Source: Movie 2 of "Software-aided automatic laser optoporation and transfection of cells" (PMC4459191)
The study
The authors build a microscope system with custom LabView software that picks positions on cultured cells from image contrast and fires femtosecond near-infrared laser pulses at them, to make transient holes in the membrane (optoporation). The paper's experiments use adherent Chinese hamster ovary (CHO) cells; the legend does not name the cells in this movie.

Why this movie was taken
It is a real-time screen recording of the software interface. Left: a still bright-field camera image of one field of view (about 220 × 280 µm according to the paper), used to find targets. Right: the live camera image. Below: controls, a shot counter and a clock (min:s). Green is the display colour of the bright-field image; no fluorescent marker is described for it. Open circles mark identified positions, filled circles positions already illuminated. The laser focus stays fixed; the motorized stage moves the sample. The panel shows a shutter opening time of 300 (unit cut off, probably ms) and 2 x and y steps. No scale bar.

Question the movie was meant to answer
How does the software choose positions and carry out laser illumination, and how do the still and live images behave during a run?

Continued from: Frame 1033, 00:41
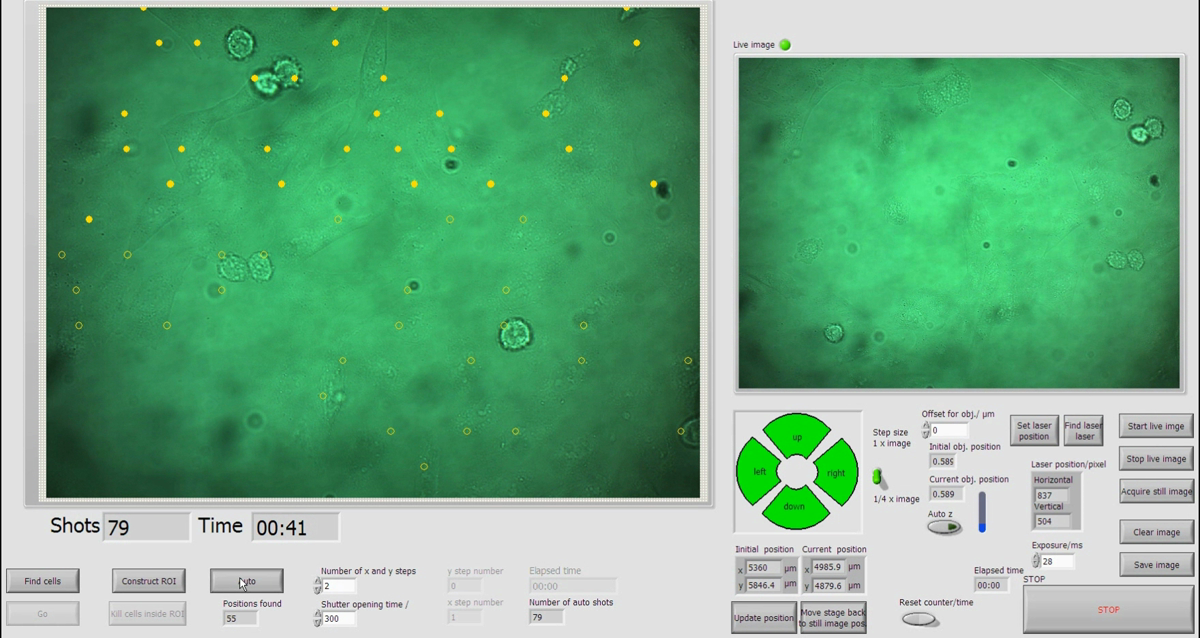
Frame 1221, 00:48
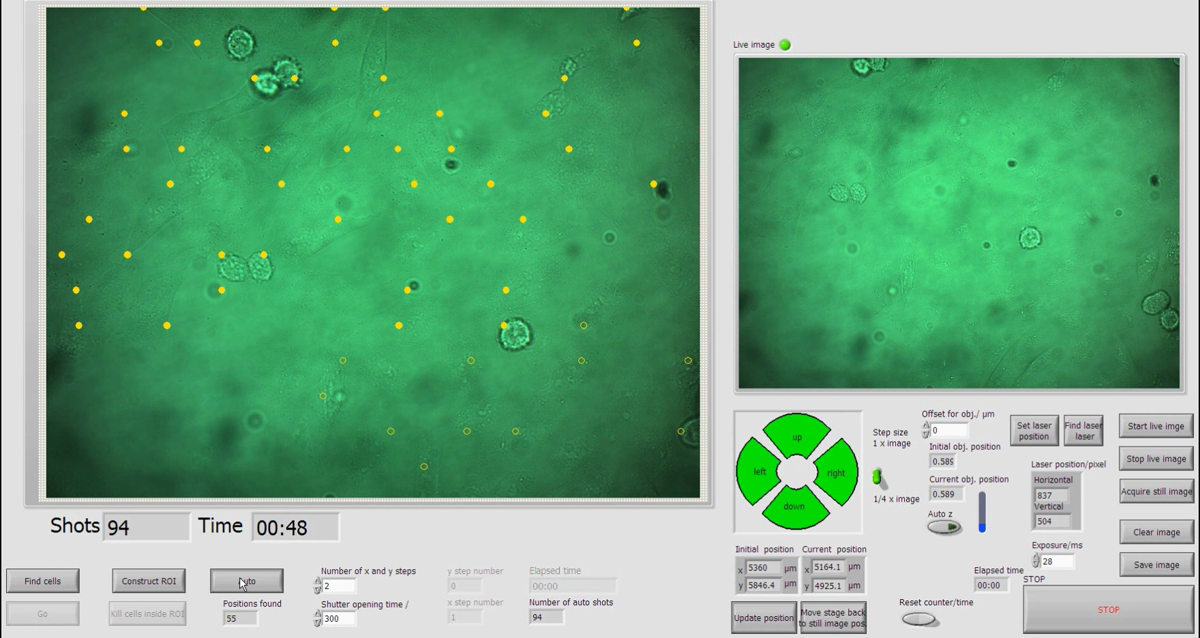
The granular, presumed daughter pair has now been illuminated at about 00:44, as 15 positions were fired in 7 s. Roughly 4 s later both cells remain joined, with the same outline and granular interior as before exposure, and no clear bubble formed on them. Any pore has therefore not yet let in enough water to swell them visibly. Rapid membrane patching would fit, but so would a missed breach. A third shot just below them may have caught a thin margin or only an optical blemish. Bubbling was sparse in these rows, with one clear small bubble, at about 00:42 on a thin area.

The lower rounded cell has just reached roughly the laser's fixed focus, and its edge target is filled. It shows no bursting or obvious blebbing, but this is only the moment of exposure. The brighter daughter pair still looks intact about 17 s after its shots.

A refractile, smooth-rimmed group has entered the live view at the field's lower edge. It is not the pair seen earlier beyond the field's side: this group overlaps the field's edge and has an open target, so it can be followed before and after firing. Uptake remains unmeasured.

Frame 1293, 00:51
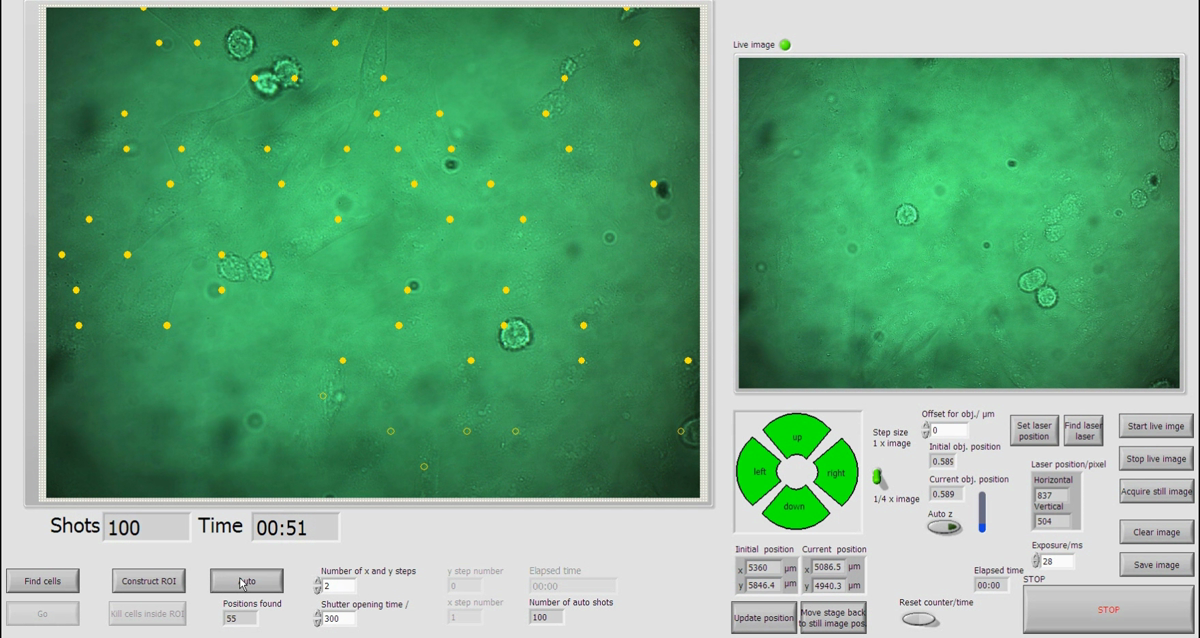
The lower rounded cell has come through its first 2 to 3 s after its edge target was fired without visible damage. As the stage brings it back into view, it is still round and about 14 µm across, with the same bumpy rim and granular interior, and shows no bleb or swelling. Its membrane and cortex therefore held, or the shot only grazed it; slow osmotic swelling remains possible.

Bubbles have returned at three of the last stops, each about 4 µm across at the focus. One formed close beside this rounded cell without visibly disturbing it. The latest lies at the row's last target, on the probable thin margin of a granular, spread cell whose thick region lies beyond the field; it shrank from about 4 to 2 µm within 0.2 s, and the cell shows no retraction. The pace is unchanged, six counts in 3 s.

The refractile group at the field's edge is now clear: its lower member has a bumpy rim, and its upper member looks two-lobed, possibly late cytokinesis or two overlapping cells. Its target is still open, so this is its pre-exposure view. Uptake is still unmeasured.

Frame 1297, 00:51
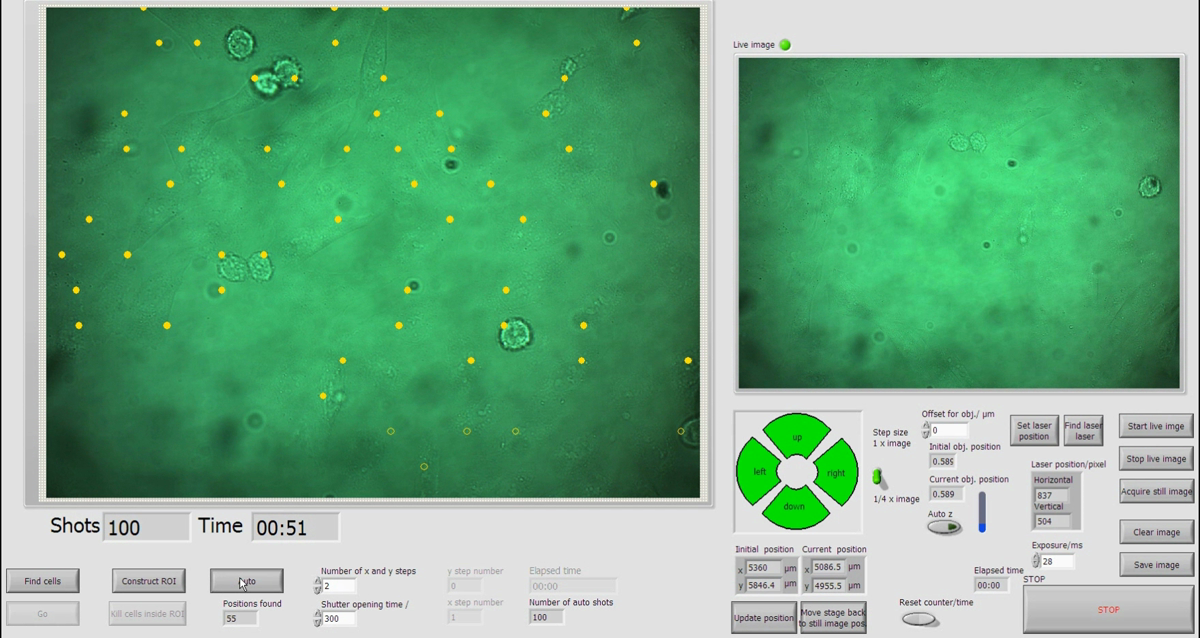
The small granular cell near the bottom of the field, probably a spindle or a thin, partly attached cell, is now the target. Its margin has reached roughly the laser focus, and its mark is the only one newly filled. The count stays at 100, so the mark is catching up with the counter rather than recording an extra shot. The cell shows no bursting, but this is about the moment of exposure.

The granular presumed daughter pair is sharp again about 7 s after illumination, still joined, with fine bumpy rims and no clear swelling. The lower rounded cell also keeps its round outline about 3 s after its shot. The dark patch now inside it is not a laser lesion or condensed nucleus: it matches a fixed optical speck that the cell has moved beneath.

The refractile edge group left by stage travel, and its target remains open. Quick resealing or missed membranes could both explain the lack of change; uptake is unmeasured.

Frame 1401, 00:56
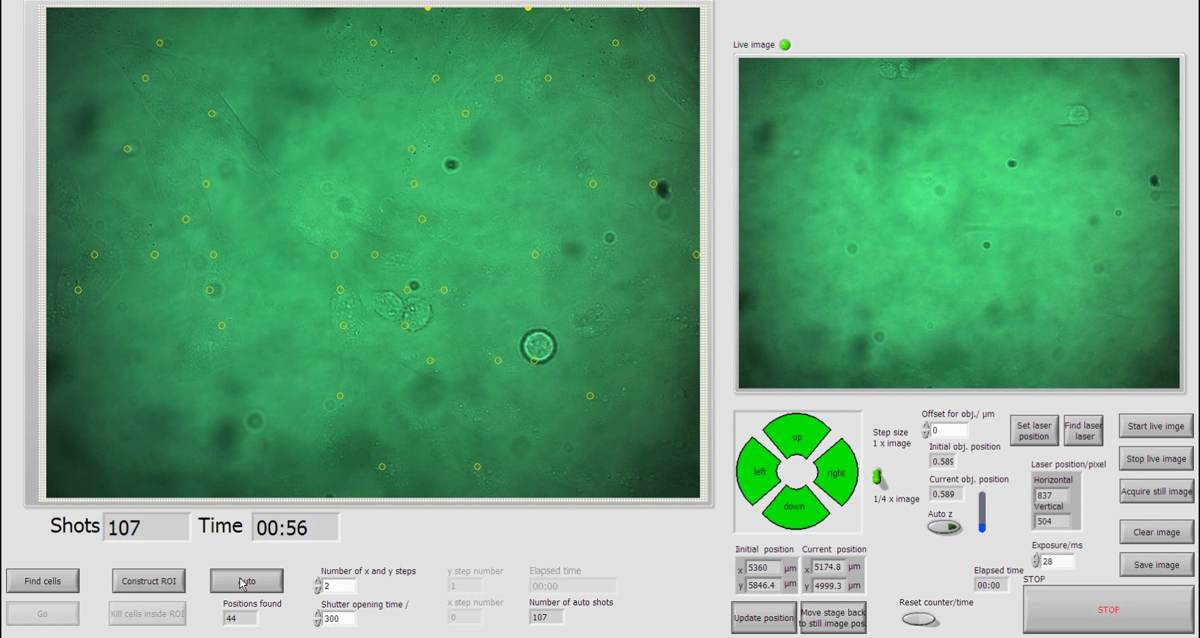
The software has finished the second field (105 shots) at about 00:54 and moved on to unexposed cells, so repair in the treated cells now overlaps with the first shots next door. The refractile edge group was targeted by about 00:53 and shows no bursting, bleb or bubble, but that view comes only moments after firing. The lower rounded cell was still sharply round, about 14 µm across, some 5 s after exposure. It and the granular pair remain attached in the blurred live view at about 7 and 12 s, so there is no early lysis, though slow swelling remains possible.

Thin areas were less quiet: two bubbles of about 3 µm formed late in the second field, and the new field's first shot made one of about 6 µm at about 00:55, among the largest so far, which was smaller within a few tenths of a second. Such bubbles mark strong energy deposition at those points, not proven pores.

The treated cells are still visible because the new field directly adjoins the last one. Its still image holds a granular touching pair, probably daughter cells respreading, and a smooth-rimmed sphere, perhaps mitotic or injured. All have open targets, so they are unexposed baselines. Of 44 positions, only two along the top edge are marked; fixed specks again attract targets. Uptake is unmeasured.

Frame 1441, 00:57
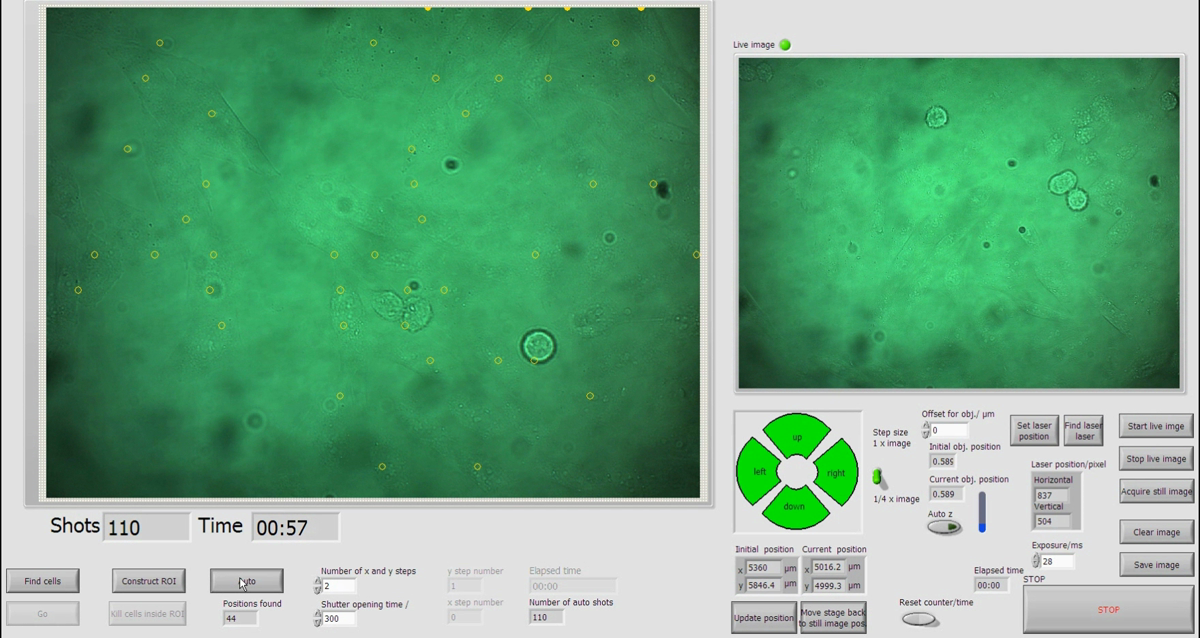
The refractile edge group has passed its first seconds after illumination: about 4 s after its target was fired, the two-lobed upper cell and bumpy, round lower cell are still touching, with sharp rims and no burst, bleb or clear swelling. The lower rounded cell of the second field is also sharp and bumpy about 9 s after its shot. The granular pair is at the very edge of the view, where it can hardly be judged. Fast patching or missed membranes still fit equally well.

Two more positions have been marked along the new field's top edge, where cells are mostly thin, and the counter, which can run ahead of the marks, reads 110; the field's touching pair and smooth sphere remain unshot.

The laser is making another bubble. A dark, round body absent on arrival appeared at the focus as this target was fired, at the tip of a thin, elongated cell. It grew from about 4 to 5 µm and is already shrinking, which fits gas formed while the shutter is open and then redissolving. An earlier one on this edge shrank to a dot within 0.2 s. The elongated cell has not retracted so far. Uptake is unmeasured.

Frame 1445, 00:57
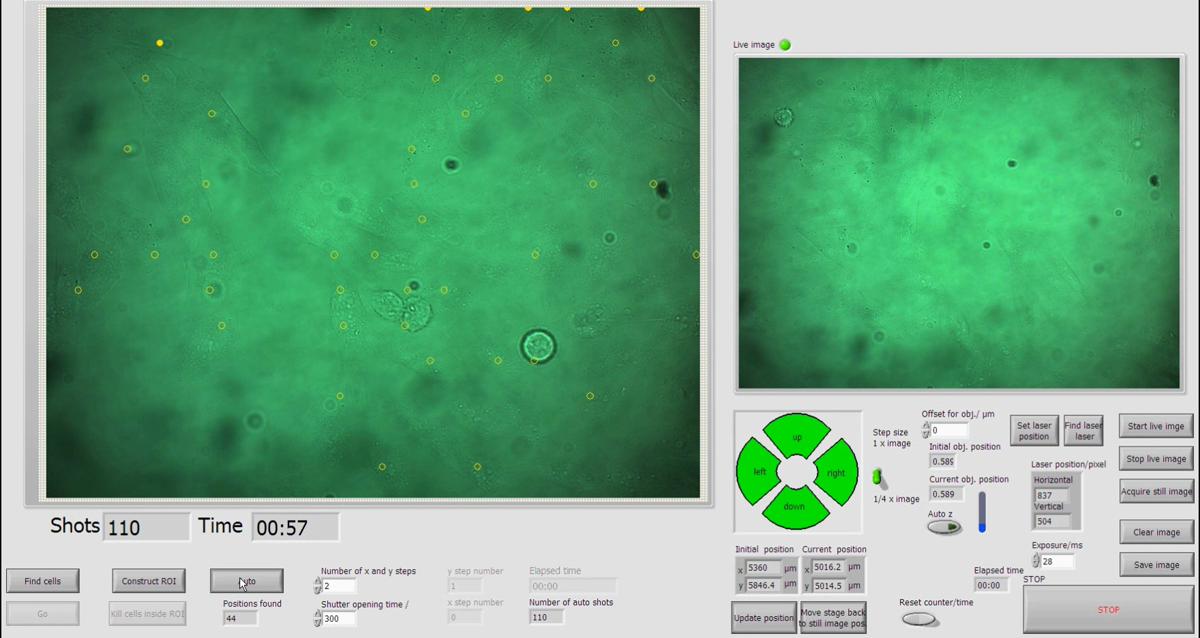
The culture has been carried back to start a new row, and a very thin, spread part of the cell layer is now at roughly the laser focus. Its target, the only newly filled mark, lies near one end of a faint, elongated cell margin. That margin shows no bubble, blebbing or retraction, but this is about the moment of exposure, and so thin a sheet could breach or be missed without visible change. The count stays at 110, so this mark is catching up with the counter.

The refractile edge group and lower rounded cell left with the stage, ending their follow-up for now. The last bubble's site has also been carried out of view, so its final collapse cannot be followed.

The stage has instead brought back the first field's rounded cell, fired on at about 00:22. Some 35 s later it is still round, bumpy-rimmed and about 12 µm across, the same as before its shot. If its membrane was breached, any ion and water entry has been too small to swell it visibly; a grazing miss would look the same. Uptake is unmeasured.

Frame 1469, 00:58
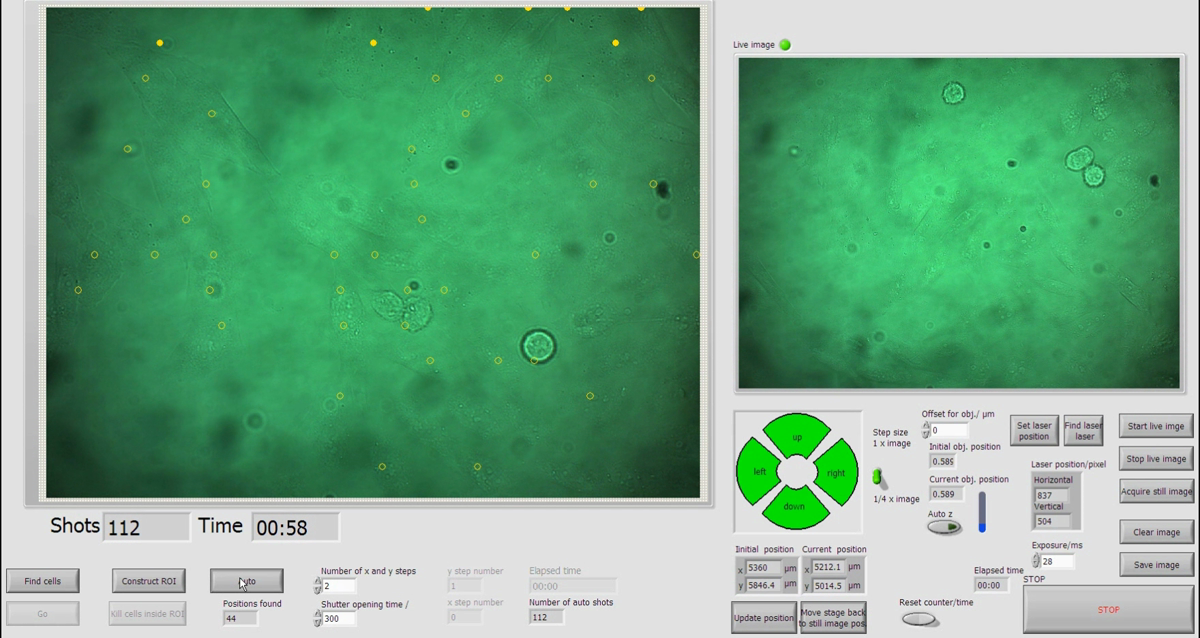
Stage travel has brought the treated cells of the second field back into view, and they have still not visibly swollen or burst. The refractile edge group is sharp about 5 s after its target was fired, its two-lobed and bumpy members still touching, and the lower rounded cell keeps its round, textured rim at about 10 s. If pores opened, ion and water entry have been contained so far, but missed membranes remain possible.

The laser has meanwhile finished the current three-position row, all on thin, spread areas with no obvious retraction; the touching pair and smooth sphere remain unshot. Another bubble, about 4 µm across, sits exactly at the focus as the row's last target is fired. It lies over a different part of the culture from the last one, so it is newly made rather than a particle carried back. The two shots before it left no comparable bubble, so the same pulse setting frees visible gas only at some spots.

A small pale body shifts relative to the cells even while the rounded cells hold still, so it is probably floating in the medium, whereas the rounded cells are still held to their surroundings. Uptake is unmeasured.

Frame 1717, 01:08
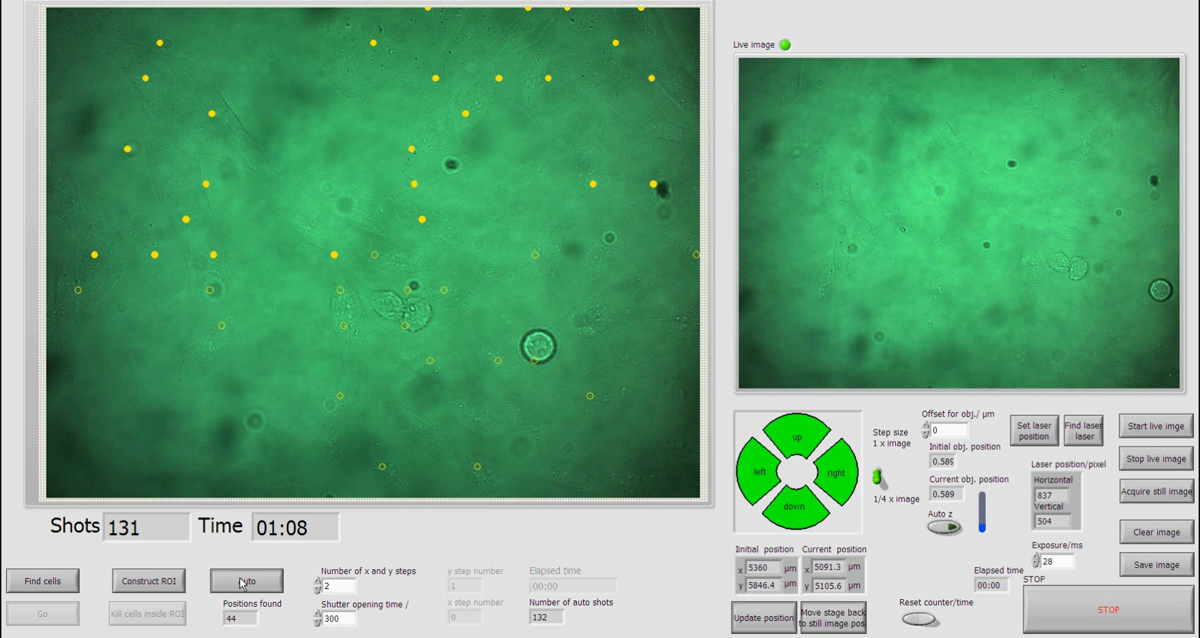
The thin, spread cells are taking another round of localized hits: 19 positions in six rows were fired in 10 s, still about two per second, with one probably chosen for a fixed speck. Their faint margins and long processes show no obvious retraction.

About five of these shots made clear bubbles at the focus, including one at the speck-associated target. The largest, about 8 µm across at about 01:07, moved with the cells when the stage stepped on and was still about 6 µm wide 0.5 s after it appeared. A remnant of about 3 µm still marks the hit position now, roughly a second after the shot. A bubble that travels with the sample is held close to the cell layer; in other work such gas bubbles lasted a fraction of a second in plain buffer and longer when protein coated them (PMC9643501).

The treated refractile edge group was still touching and sharp-rimmed at about 01:05, roughly 12 s after its shot, so rapid osmotic lysis looks unlikely for its visible part, though a missed membrane would look the same. The granular touching pair and smooth sphere are still unshot and hold their shapes through repeated stage travel, so movement alone is not disturbing them. The pair's row comes next after this one. Uptake is unmeasured.

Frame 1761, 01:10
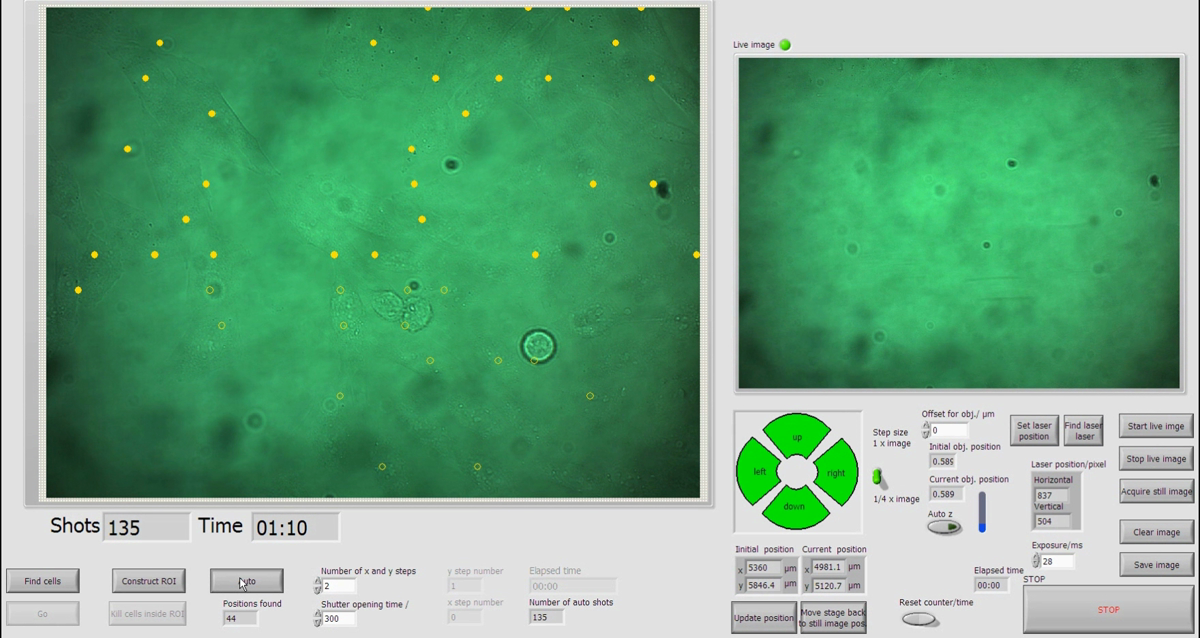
Bubbles formed at two consecutive stops as this row ended. One about 4 µm across appeared at the focus on the row's second-to-last target. The next, at the field margin, reached about 5 µm and shrank to about 4 µm within 0.2 s. The remnant of the large bubble from about 01:07 kept its place among the cells through two further stage steps, so it lasted nearly 2 s, held at the spot that was hit. Appearance at the focus on firing, shrinkage and travel with the sample together make laser-made gas the best explanation, rather than drifting debris. In other work bubbles mark strong energy deposition, but contact with them did not by itself kill cells (PMC9643501), so they do not prove a larger breach.

The granular touching pair and smooth sphere crossed the live view sharp and unchanged, still unshot. Their streaks now are stage motion, as the pair's row begins with a first mark at the opposite edge of the field. Four shots took about 2 s; uptake is unmeasured.

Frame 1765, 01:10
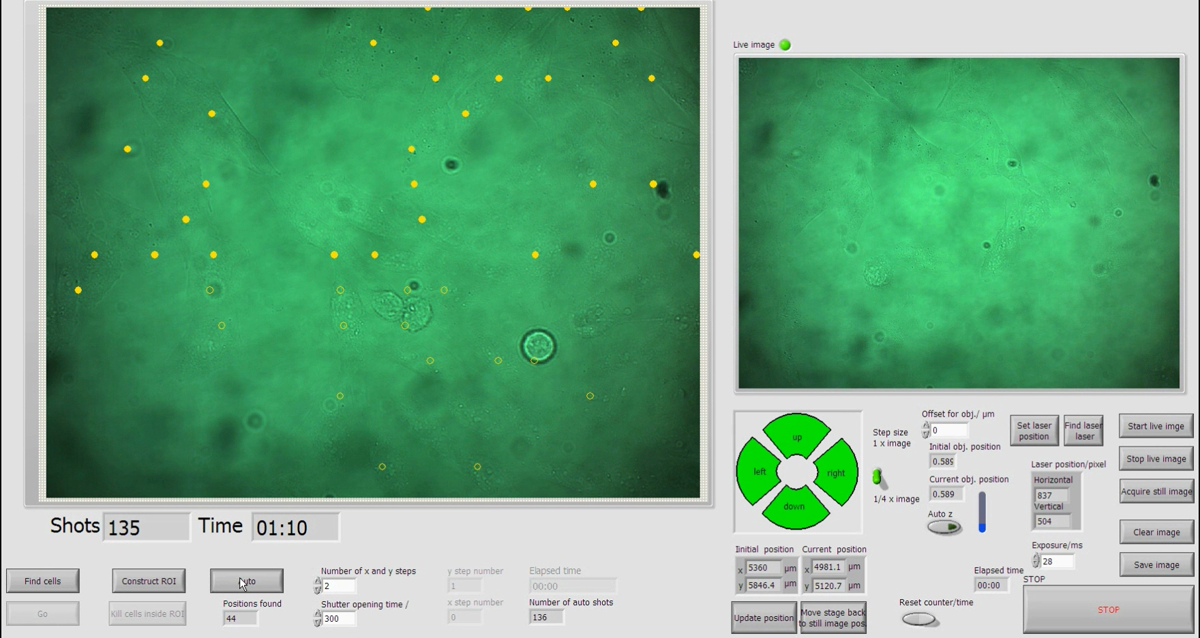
A granular, spread cell at the edge of the field is now at the laser focus, and it is probably carrying another, smaller bubble. The stage has just stopped and the cells are sharp again. A small dark body, only about 2 to 3 µm across, sits within the cell's granular, probably perinuclear region, at the position where earlier bubbles formed. It was absent during travel, so it is not one of the fixed specks, but blur could have hidden a granule selected for its contrast, and this one is smaller and fainter than the clear bubbles. A bubble here would mean strong energy deposition inside or against a thick part of the cell, yet the cell shows no blebbing or retraction at this early moment.

A rounded granular neighbour lies outside every field treated so far in this run, so it is probably unexposed and useful for comparison. The touching pair and smooth sphere are still unshot; uptake is unmeasured.

